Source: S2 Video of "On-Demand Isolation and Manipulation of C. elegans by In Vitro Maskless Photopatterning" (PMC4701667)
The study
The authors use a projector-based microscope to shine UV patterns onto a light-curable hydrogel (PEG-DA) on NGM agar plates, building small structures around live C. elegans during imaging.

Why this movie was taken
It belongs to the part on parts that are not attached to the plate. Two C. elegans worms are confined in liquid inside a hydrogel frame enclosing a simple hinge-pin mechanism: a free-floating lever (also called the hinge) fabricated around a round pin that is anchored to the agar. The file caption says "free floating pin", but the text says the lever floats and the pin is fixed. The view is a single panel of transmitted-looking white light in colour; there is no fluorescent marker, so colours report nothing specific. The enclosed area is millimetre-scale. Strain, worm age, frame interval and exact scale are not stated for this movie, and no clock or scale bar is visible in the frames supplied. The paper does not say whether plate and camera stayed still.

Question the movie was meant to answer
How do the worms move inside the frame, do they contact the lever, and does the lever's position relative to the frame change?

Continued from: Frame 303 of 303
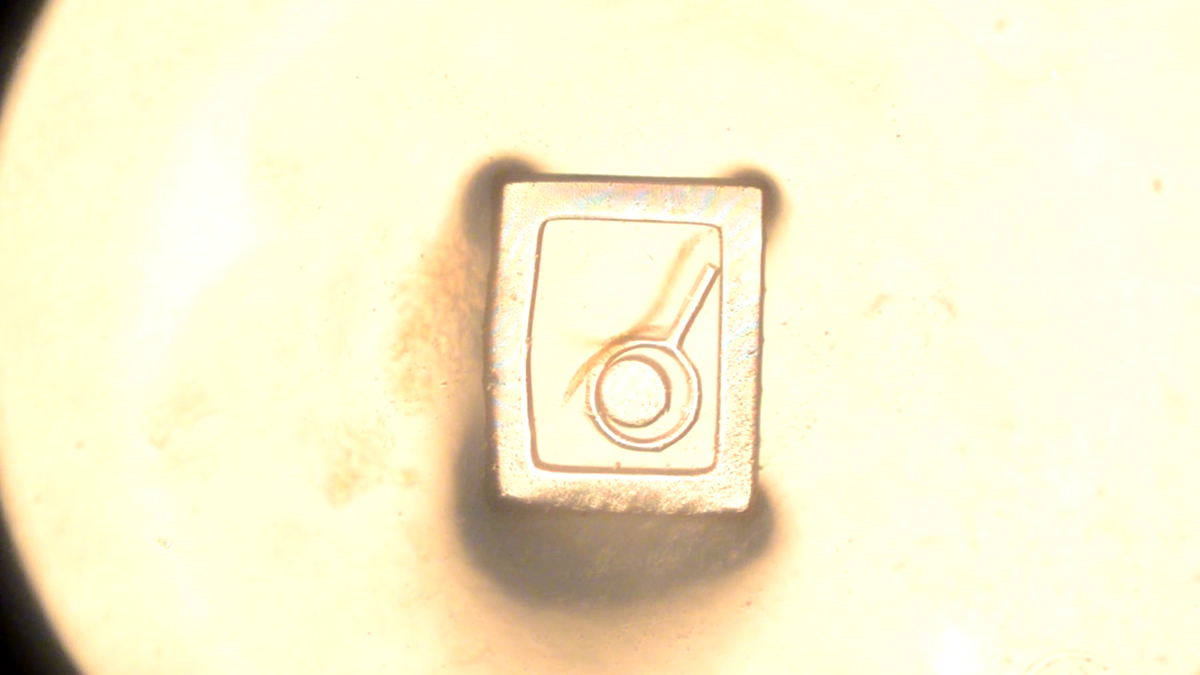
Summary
Two worms lie in liquid around a loose hydrogel lever. One swims steadily, its opposing body-wall muscles shortening alternately to flip each bend, while the other changes shape slowly. Times are frame numbers, because the frame interval is unknown.

In frames 1–144, the swimmer beat between the long wall and the ring, every 16 frames at first and every 18–19 later. The lever moved in steps, once per beat, as the swimmer bowed toward the ring. The first two steps rocked it and shifted the ring, and later ones turned the arm about 18 degrees toward the opposite wall. The other worm slowly reversed its curve beside the arm's tip.

A probable cut at 144–145 hides how both worms reached the arm's other side. Afterwards one beat every 15–16 frames, with each reversal starting near the arm's tip, while the slower worm lay by the arm base, sliding and gradually changing curve. The arm turned again with the swimmer's strokes, about 3 degrees at 157–161 and 4 degrees at 187–192, slipping back slightly between. It then stayed beside the wall to the end, about 22 degrees from its starting angle.

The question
The movie answers most of this. One worm swims by alternating bends while the other bends slowly and drifts or slides. The lever's position relative to the frame clearly changes: compare frames 1, 77, 144, 157, 192 and 303, allowing for the turned view at the cut. The pin stays put while the ring shifts and the arm rotates.

Contact is probable but unproven. Bodies meet or overlap the ring, arm base and tip (frames 8, 25, 92, 159, 188, 224), but overlap in depth can't be excluded. The timing points to the swimmer as the driver, since the lever's movements follow its strokes and not the slower worm's larger moves. Whether the force passes by direct pressing or through squeezed liquid stays open.

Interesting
First, the lever advances in small steps locked to the swimmer's beat, sometimes with a slight turn back, until the wall stops it (frames 1–192). Viscous drag probably leaves it near wherever each stroke ends, so repeated strokes from one side add up. I'm confident of the timing and less so of the mechanism. Tracer beads, or each worm alone with the lever, would separate pressing from flow.

Second, the worms differ greatly in activity while sharing the same liquid. The slower one could be quiescent, since worms in liquid are known to alternate swimming with quiescence [PMC2834598], or older, injured or hindered. It isn't wholly still: it flicks at 141–143 and is otherwise rocked at about the swimmer's beat, probably by flow. I'm confident of the difference, not its cause. Isolating each worm, or imaging muscle calcium, would help.

Third, reversals always begin at one end of the swimmer and spread along it: the end between ring and corner before the cut (frames 16, 118, 136), the end near the arm's tip after it (frames 151, 174, 182, 237, 277). Wave order therefore survives tight confinement, and the head probably lies at that end if the worm swims forward. I'm fairly sure of the order. A head marker would settle the direction.

Fourth, the beat lengthens from 16 to 18–19 frames before the cut and from 15 to 16 after it. This could be fatigue or mechanical loading, but the second change is small and rests on evenly spaced frames. Timestamped recordings with and without the lever and second worm would test it.

